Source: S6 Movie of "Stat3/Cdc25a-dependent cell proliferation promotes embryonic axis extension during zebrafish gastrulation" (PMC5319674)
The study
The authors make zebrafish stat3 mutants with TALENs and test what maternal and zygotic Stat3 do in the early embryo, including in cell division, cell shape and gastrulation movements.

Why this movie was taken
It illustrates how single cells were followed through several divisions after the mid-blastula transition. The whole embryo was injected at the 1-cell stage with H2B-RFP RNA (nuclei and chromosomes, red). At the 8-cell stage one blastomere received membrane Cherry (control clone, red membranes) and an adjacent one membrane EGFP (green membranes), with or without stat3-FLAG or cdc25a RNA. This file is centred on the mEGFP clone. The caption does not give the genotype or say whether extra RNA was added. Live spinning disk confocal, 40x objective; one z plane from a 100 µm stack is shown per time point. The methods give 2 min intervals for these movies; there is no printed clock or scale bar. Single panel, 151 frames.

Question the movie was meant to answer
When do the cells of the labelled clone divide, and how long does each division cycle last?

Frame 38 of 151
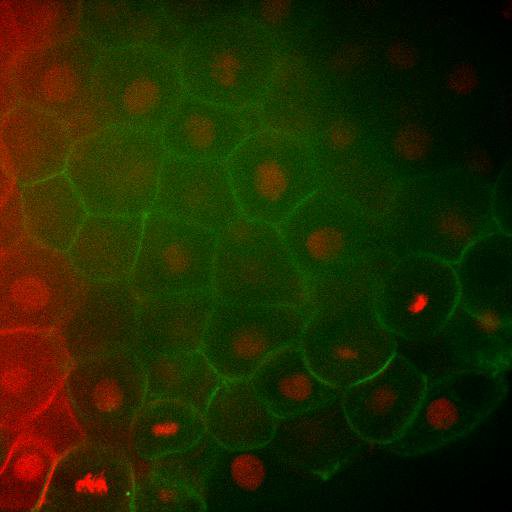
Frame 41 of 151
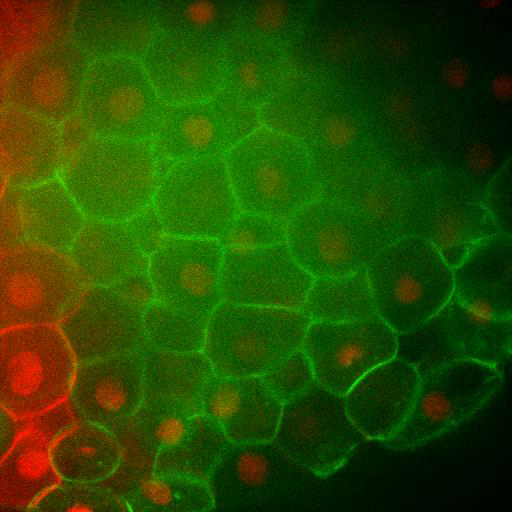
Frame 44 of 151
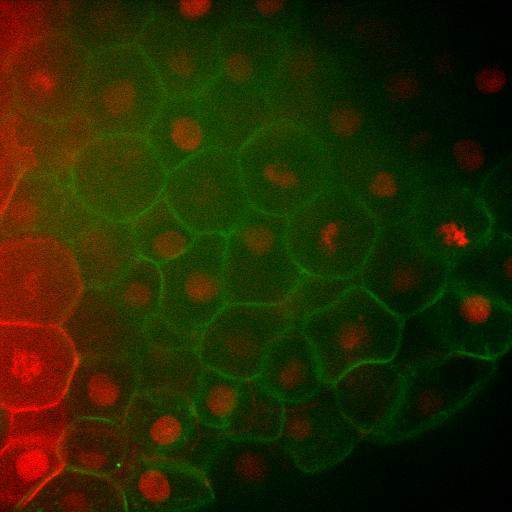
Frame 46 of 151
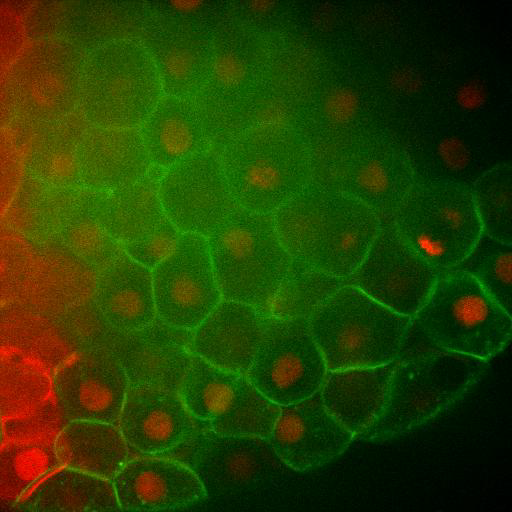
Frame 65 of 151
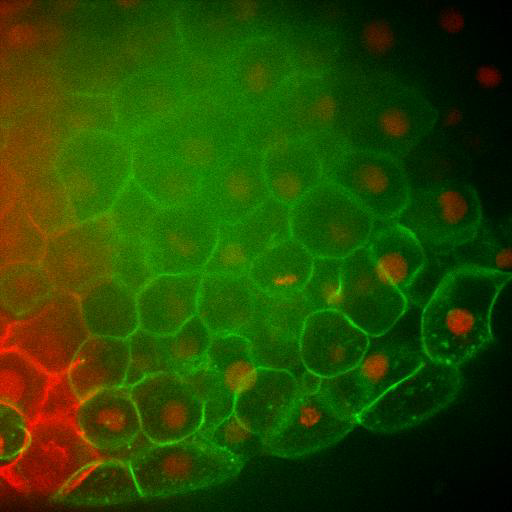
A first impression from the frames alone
Two sisters part company: the deep daughter divides after about 82–84 min while the flattened surface daughter shows no mitosis. Seen: one division at about frame 36 gives a deeper daughter and one at the embryo surface. The deep one keeps a smooth nucleus, condenses at frames 76–77 and is divided by about frame 78–79. The surface one stretches along the margin and shows no mitosis in the sampled plane. Established knowledge: enveloping-layer (EVL) cells lengthen their cycles earlier than deep cells. Inference: the timing difference may be set at or just after an out-of-plane division, by unequal volume, unequal inheritance of a maternal factor such as Cdc25a, or surface stretch. All three can be tested in one sister pair. Only one pair could be followed, and single-plane sampling could hide a surface mitosis.

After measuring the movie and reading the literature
One sister divides; her surface sister apparently waits
In one early zebrafish embryo, a cell at the edge split into an inner and an outer daughter; the inner one divided again about 83 minutes later, while the outer one flattened and showed no sign of dividing, although its nucleus had by then left the imaged plane.

The tests that would settle this could not be run: the outer nucleus cannot be followed in depth because the stack is not supplied, and no deep/deep sister pair could be followed as a control. What follows rests on 1 of 1 scoreable pair, judged by membrane shape; by chromatin it is 0 of 1.

At the lower edge of the mEGFP clone a large margin cell condenses its chromosomes at frames 34-36 and divides at frame 37. Two chromatin masses and the furrow between them are in view, so the inner and outer cells are sisters. The division points inward from the surface and lies mostly in the image plane.

The inner daughter behaves as the first reader said. Its nucleus is smooth in sampled frames to 66, condenses at 75-76, and the rounded cell has become two by 78-79. That is 82-84 min, after a mother cycle of about 36-38 min, close to cycles 13 and 12 in the paper's pooled charts.

The outer daughter is less secure. It has an interphase nucleus in sampled frames 41-64 and stretches along the surface from an aspect ratio of 1.6 to about 4. Its nucleus fades between 64 and 68, as does the inner sister's, so focus changed; a ghost remains to about 75. Through about frame 111 the cell stays flat, without rounding or a new junction.

Several results go against a clean story. The in-plane area halves between 75 and 96, and a nucleated surface cell slides in at 104-117; both could follow a hidden division. Other surface cells divide in the same field at 52-66, one after about 46 min, so being at the surface does not by itself stop or lengthen every cycle. I put 0.7 on a truly longer outer cycle.

The cause is untested. In one plane the newborn sisters have similar cell and nuclear areas, weak evidence against unequal volume. Cdc25a was not imaged. Stretching precedes the inner division, which is only compatible with a role. The left neighbour shares the geometry but its inner daughter is lost, and S7 cannot test the point.

The source text, Fig 6 and S7 Fig pool cycle lengths and do not separate layers or sisters; Fig 9 was not opened. The nearest paper opened reports that surface-layer proliferation slows by 50% epiboly. Only the comparison within one sister pair is left as new, and older mitotic-domain work that I could not open probably covers the general contrast.

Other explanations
1) Outer mitosis missed above or below the plane at about the same time as the inner one (about 0.3). For: nucleus lost after 75, focus change at 66-68, in-plane area halved by 96, a nucleated surface cell sliding in at 104-117 that could be a daughter. Against: no rounding or new junction in any frame 76-111, whereas the inner sister rounds conspicuously. A division as late as about frame 100 would still be a cycle of about 126 min. 2) Ordinary sister scatter in cycle 13 (about 0.15): no deep/deep pair was followed, so it cannot be excluded. 3) Unequal volume as the cause. Weakly against: in one plane at frames 46-48 cell areas are similar (outer 3574-3649, inner 3612-3935 px) and nuclei are similar (outer 467-685, inner 442-574 px at 44-48). Volume not measured. 4) Unequal Cdc25a inheritance: no data. 5) Surface stretch: elongation (aspect 3.0 by frame 64) precedes the inner mitosis, so order is compatible; no causal test. 6) Not sisters: contradicted by the frame 36-37 anaphase (about 0.03).

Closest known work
Nearest opened: PMC8034978 (passages read): EVL cells thin and EVL proliferation slows by 50% epiboly, citing Campinho 2013. Same: flattening surface cells with slowing division. Differs: population level, later stage, no deep sister. What is left as new is only the direct comparison of one surface cell with its own deep sister. PMC3744077 (passages): deep cells in an asynchronous 13th cycle between sphere and 50% epiboly; no surface/deep sister timing in those passages. PMC13680386 (passages): classifies EVL, YSL and deep nuclei and infers cycle phase across the MBT; no sister timing in those passages. PMC2873407 (passages): EVL forms early; no cycle data found. PMC3131289 (abstract; body search): asynchronous, volume-asymmetric cleavage in medaka; no sister/EVL passage found. PMC3332010 (passages): spindle position in a surface epithelium during epiboly; not sister timing. From memory, not opened (leads only): Kane, Warga and Kimmel 1992 on mitotic domains; Kimmel and Law 1985; Xiong et al. 2014; Dalle Nogare 2009. These very probably cover the general contrast.

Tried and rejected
S7 as a repeat: little or no margin in view. Left neighbour as a second full pair: its inner daughter leaves the plane. Fading of the outer nucleus as biology: rejected, the inner one fades in the same frames. Unequal birth size: no sign in one plane. Duplicate frames: none, smallest frame-to-frame difference 4.08. Green brightness flickers between frames, so no claim is made from it. No deep/deep control was obtained. One script failed and was rerun. All ten searches were used; no sister-level surface/deep timing paper among the hits.

